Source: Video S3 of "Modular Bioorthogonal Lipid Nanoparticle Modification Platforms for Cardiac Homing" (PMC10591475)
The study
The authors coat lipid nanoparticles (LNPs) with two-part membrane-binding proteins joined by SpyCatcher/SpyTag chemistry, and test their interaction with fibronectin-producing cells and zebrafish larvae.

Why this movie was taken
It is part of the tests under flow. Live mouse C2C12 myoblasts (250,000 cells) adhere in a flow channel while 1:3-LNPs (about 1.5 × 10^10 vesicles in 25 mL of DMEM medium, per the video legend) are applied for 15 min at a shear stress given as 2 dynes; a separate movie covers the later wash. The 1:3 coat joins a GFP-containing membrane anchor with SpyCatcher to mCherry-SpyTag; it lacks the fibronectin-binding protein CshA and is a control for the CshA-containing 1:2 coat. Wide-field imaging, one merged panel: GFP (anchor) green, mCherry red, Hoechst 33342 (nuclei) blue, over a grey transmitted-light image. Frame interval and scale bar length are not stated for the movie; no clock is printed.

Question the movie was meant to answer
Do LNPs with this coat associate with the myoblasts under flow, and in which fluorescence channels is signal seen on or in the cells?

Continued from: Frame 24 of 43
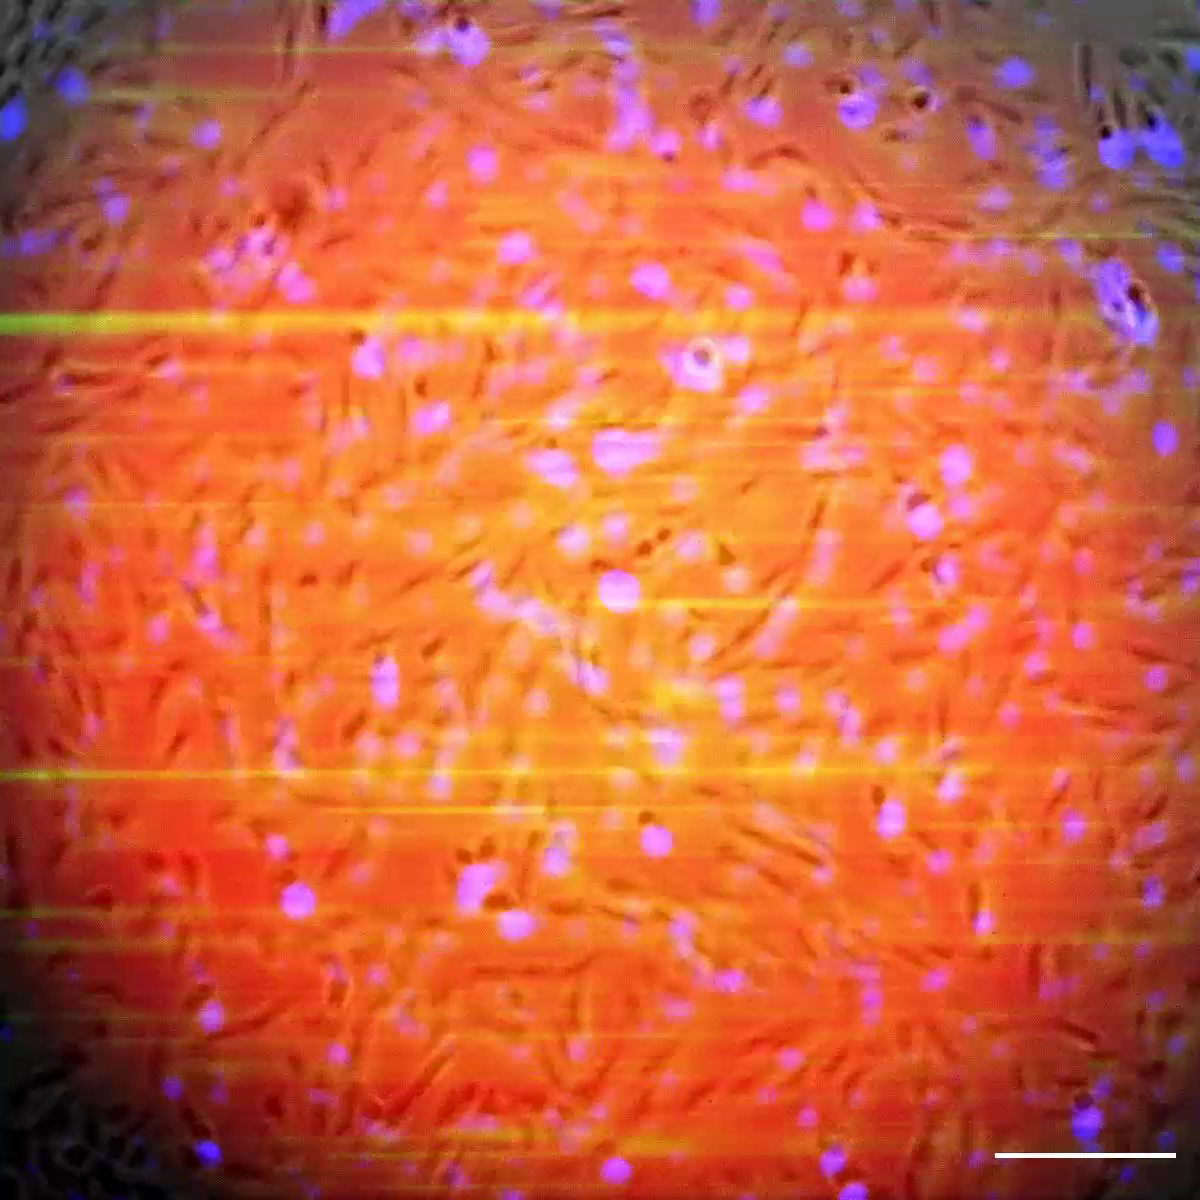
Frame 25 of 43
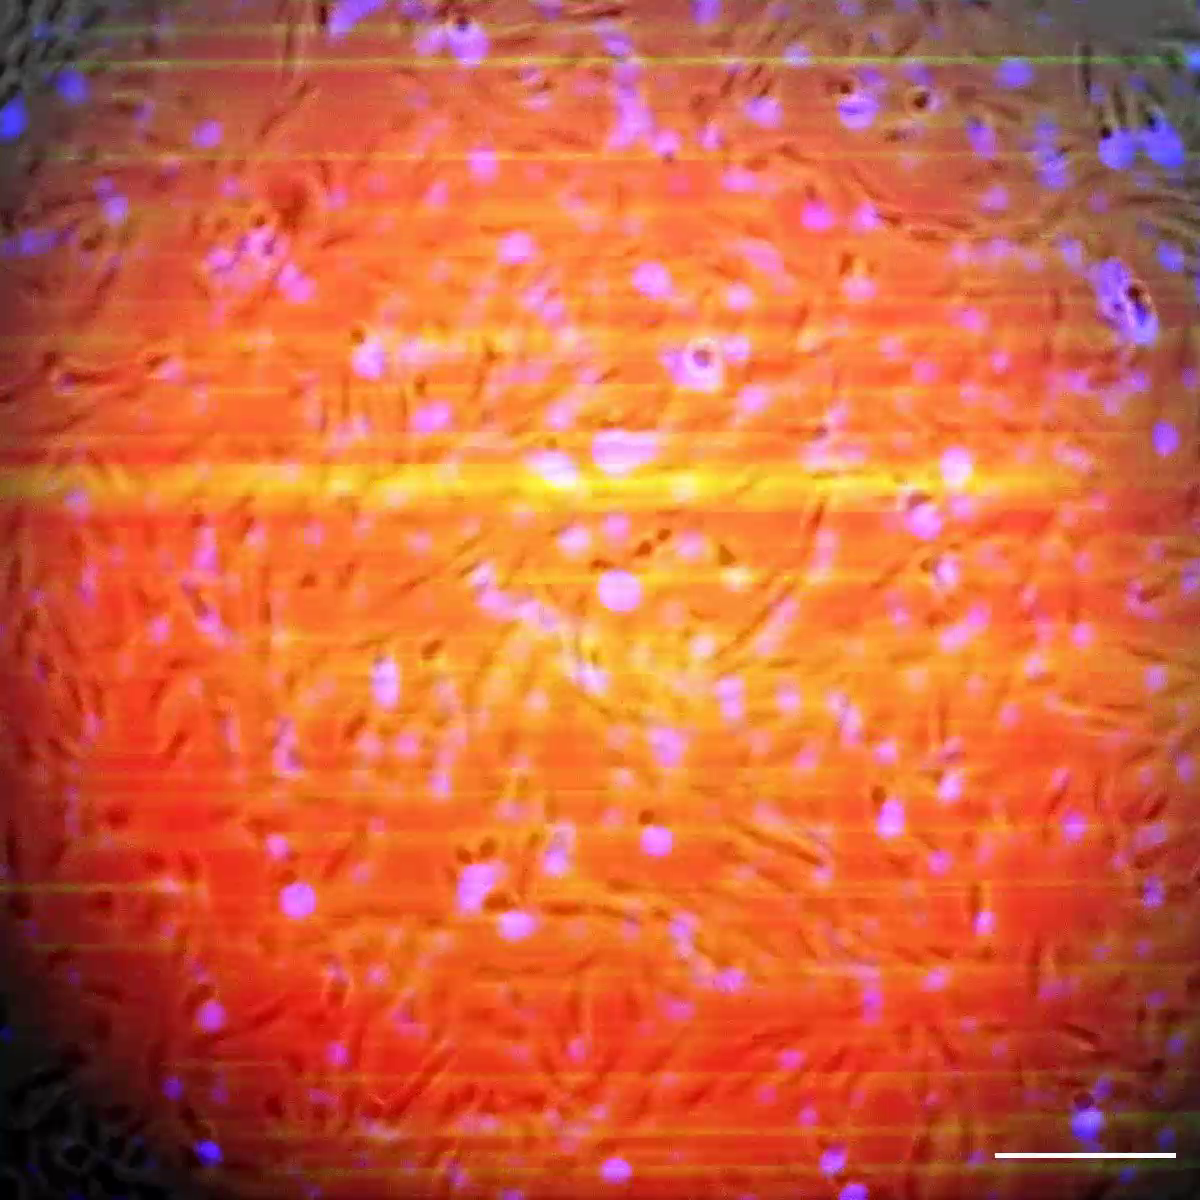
The flow brings another large load of GFP-bearing material over the myoblasts, and the previous aggregate leaves nothing visible behind. The broad upper-left streak has gone without depositing bright bodies along its path. A wider, softer band now crosses the middle of the sheet, probably a large aggregate or loose cluster travelling well above the cells. Nuclei beneath it look whiter because GFP light overlays Hoechst; this is not evidence of uptake. The band is strongest near the centre and fades toward the right margin, as uneven illumination would produce, so its brightness cannot be read as particle number.

The faint cell-patterned GFP persists beside the band, independent of its path. The mCherry haze is saturated over the centre and would hide weak binding there. The flattened cells and the remaining conspicuous rounded bodies hold position, so the preceding loss looks like an isolated detachment rather than the start of sheet peeling.

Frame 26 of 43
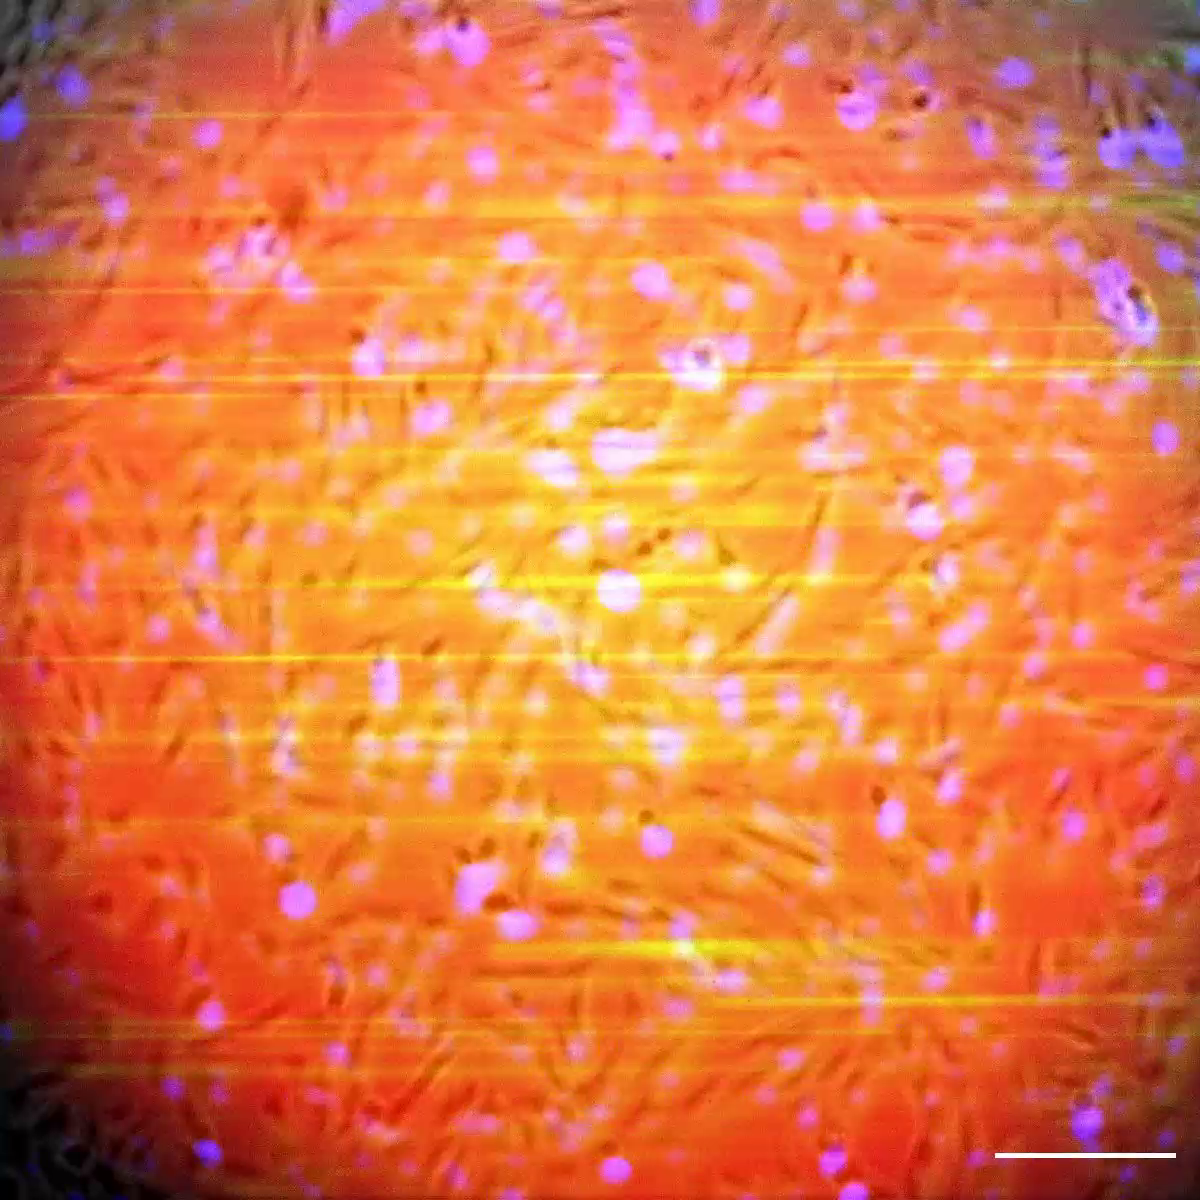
The flow carries the large GFP-bearing cluster past the myoblasts without any visible capture of it. The soft band over the middle of the sheet is gone within one frame and leaves no bright bodies along its path. Many thinner GFP streaks replace it, as expected if smaller aggregates or fragments arrive spread across the channel. A streak that had crossed a pale nucleus near the left margin also disappears, and that nucleus loses its whitish tint, which supports overlay rather than particles held on the cell.

GFP and mCherry hazes rise together over most of the sheet and reach slightly further toward the lower-left margin. More unresolved particles in the overlying medium would do this, but so would illumination or display scaling. The rise is poor evidence for attachment: although the haze jumps, the GFP difference between cells and cell-free gaps hardly changes. The fast haze and the slow cell-patterned GFP are therefore separable signals, and only the second is a candidate for binding. Flat cells and the conspicuous rounded bodies stay attached.

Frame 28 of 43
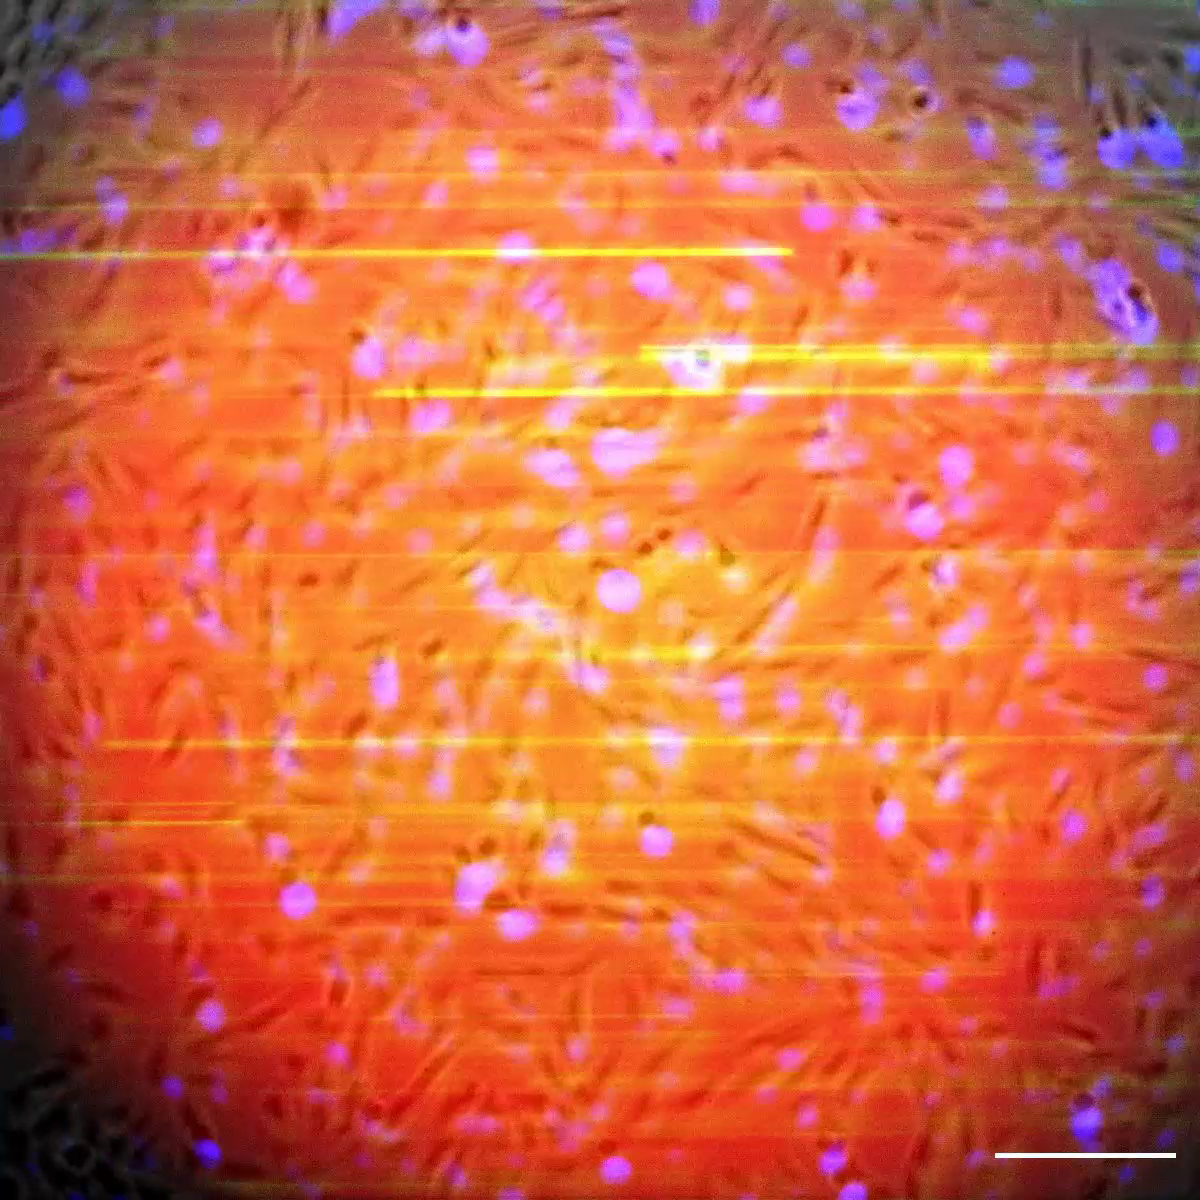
The rise in haze over the myoblasts reverses, so it gives no sign of coat accumulating in their membranes. The centre of the sheet stays bright for one more frame, then GFP haze falls, and at the margins, where mCherry is not saturated, mCherry falls with it. Stably attached coat should not disappear so quickly; a passing particle-rich pulse or a shared change in illumination or display scaling fits better. The joint rise and fall is compatible with both halves of the coat travelling together but does not prove it, since scaling would move both. The weak excess of GFP over cells relative to cell-free gaps outlasts the drop, as expected for material that stays with cells.

Several strong GFP streaks now end abruptly over the upper cells. One bright segment crosses a conspicuous rounded cell and continues beyond it, so the cell has not stopped it. That segment is shorter than neighbouring streaks, perhaps because its aggregate travels in slower fluid nearer the sheet, though overlapping tracks are possible. The flattened cells and rounded bodies remain attached.

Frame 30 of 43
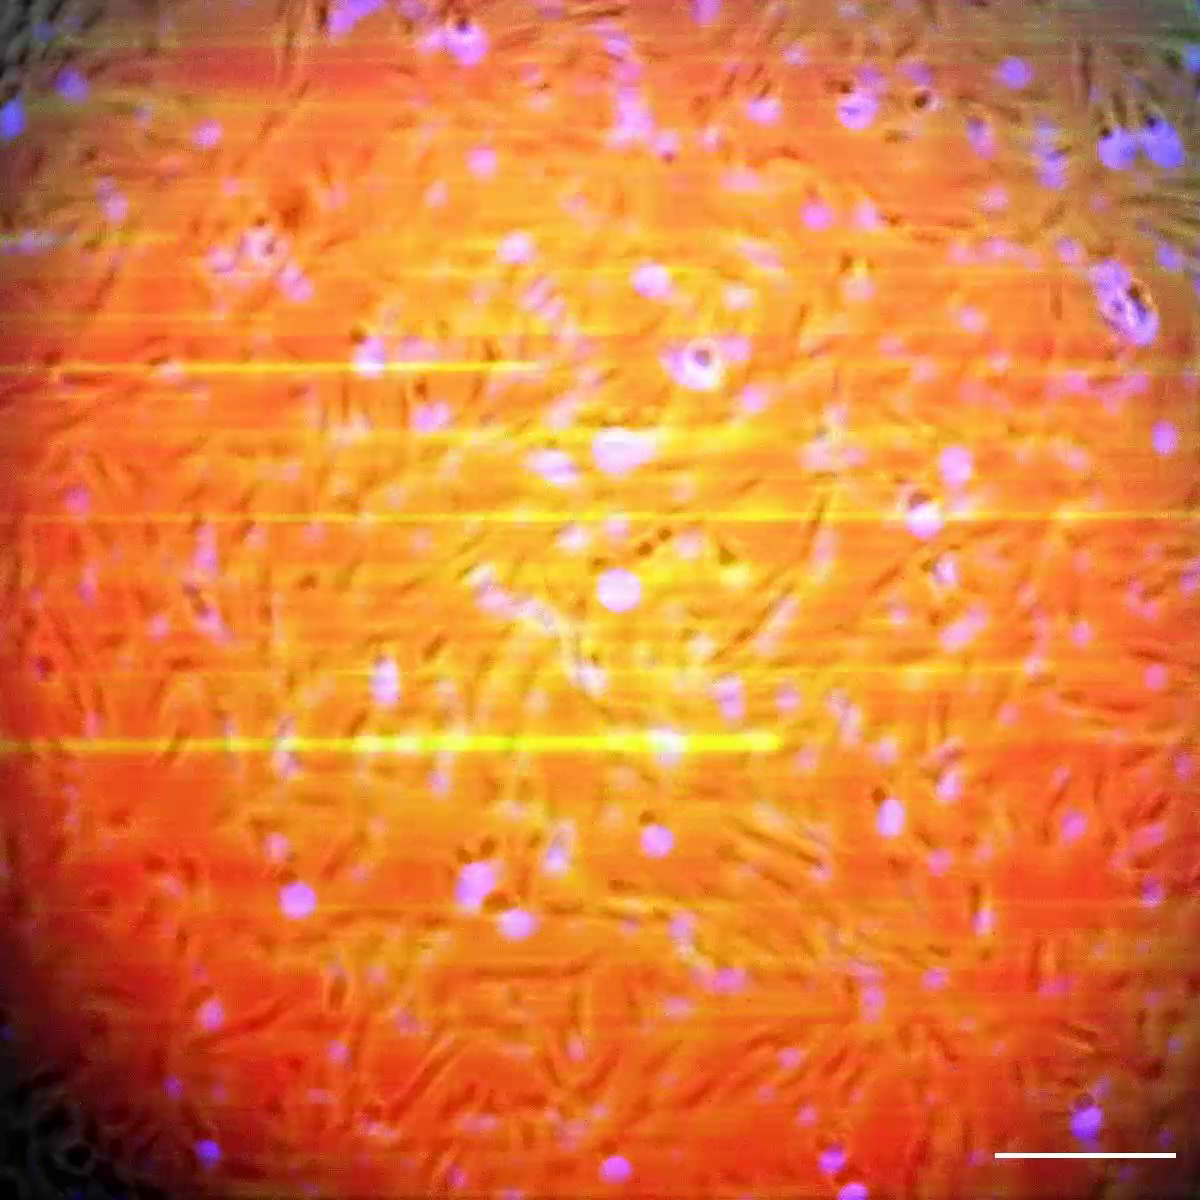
The flow brings a new pulse of labelled material over the myoblasts. GFP haze stays modest for one frame, then rises sharply over the central and upper cells, and mCherry at the unsaturated margins rises with it. Part of the GFP gain is uneven, in soft bands that follow the flow axis and cross spindle cells at any angle, leaving less GFP-rich lanes between them. Display scaling alone would not create such lanes, so at least part of the rise is probably out-of-focus particles or loose clusters moving above the sheet; the shared rise in mCherry could still include a change in illumination or scaling. Beneath the lanes, the slower GFP pattern that follows cells keeps its level instead of jumping, so this pulse did not visibly add to it.

The rounded cell crossed by a bright GFP segment keeps no GFP body once it has passed, and the other abruptly ending streaks leave none at their ends, so contact, if any, was brief. The new broad streak lies near an earlier lane that was clear in between; it is a fresh passage, not retained coat. Flat and conspicuous rounded cells remain attached.

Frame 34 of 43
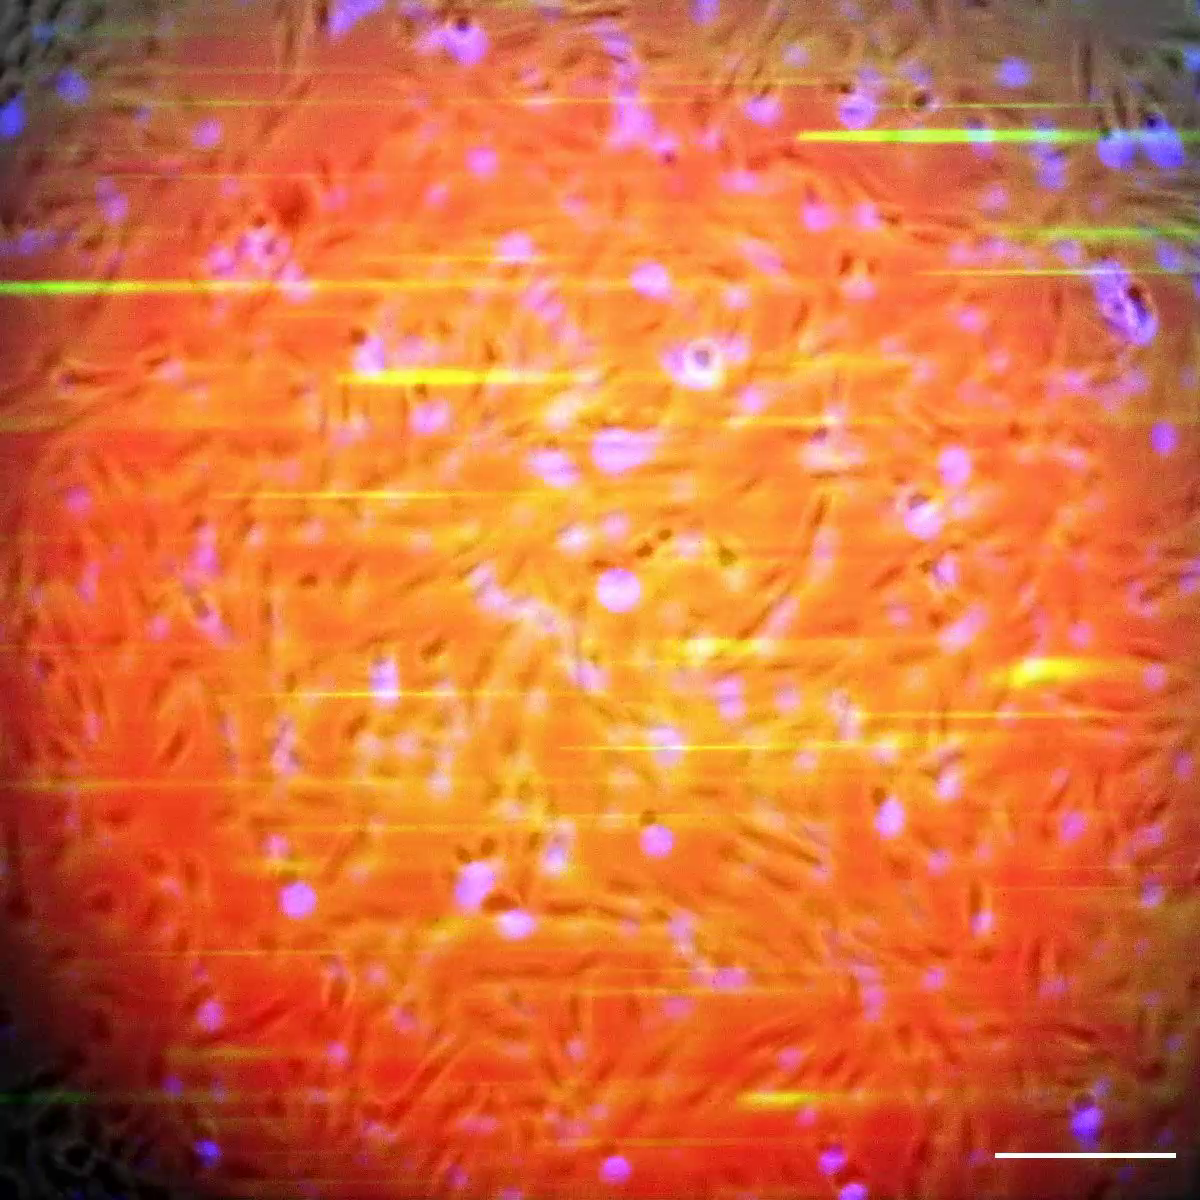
The pulse of labelled material eases over the myoblasts, leaving no aggregate behind but exposing GFP that follows the cells. The haze stays GFP-rich for one more frame, then falls partway as streaks thin to a few, remaining above its level before the pulses; mCherry stays high. The soft lanes along the flow axis fade, supporting the view that they were particles or loose clusters above the cells. With few streaks in the way, no GFP bodies remain, yet cell-covered areas are brighter in GFP than the cell-free gaps between them, by about four times the early margin. Labelled medium alone should not respect those gaps, so anchor-bearing material has probably associated with the cells. Soft focus prevents telling membrane from interior.

The flow then probably slows or pulses again: many GFP segments are short and of unequal length, as in the earlier lull. Several are brightest at the same end and taper along the flow axis, as expected if the aggregates changed speed together during the exposure. The flow direction is not shown, so this could be acceleration or slowing. The brightest body near the right margin shares this taper, so it need not be attached. The flat cells and conspicuous rounded bodies stay adherent.

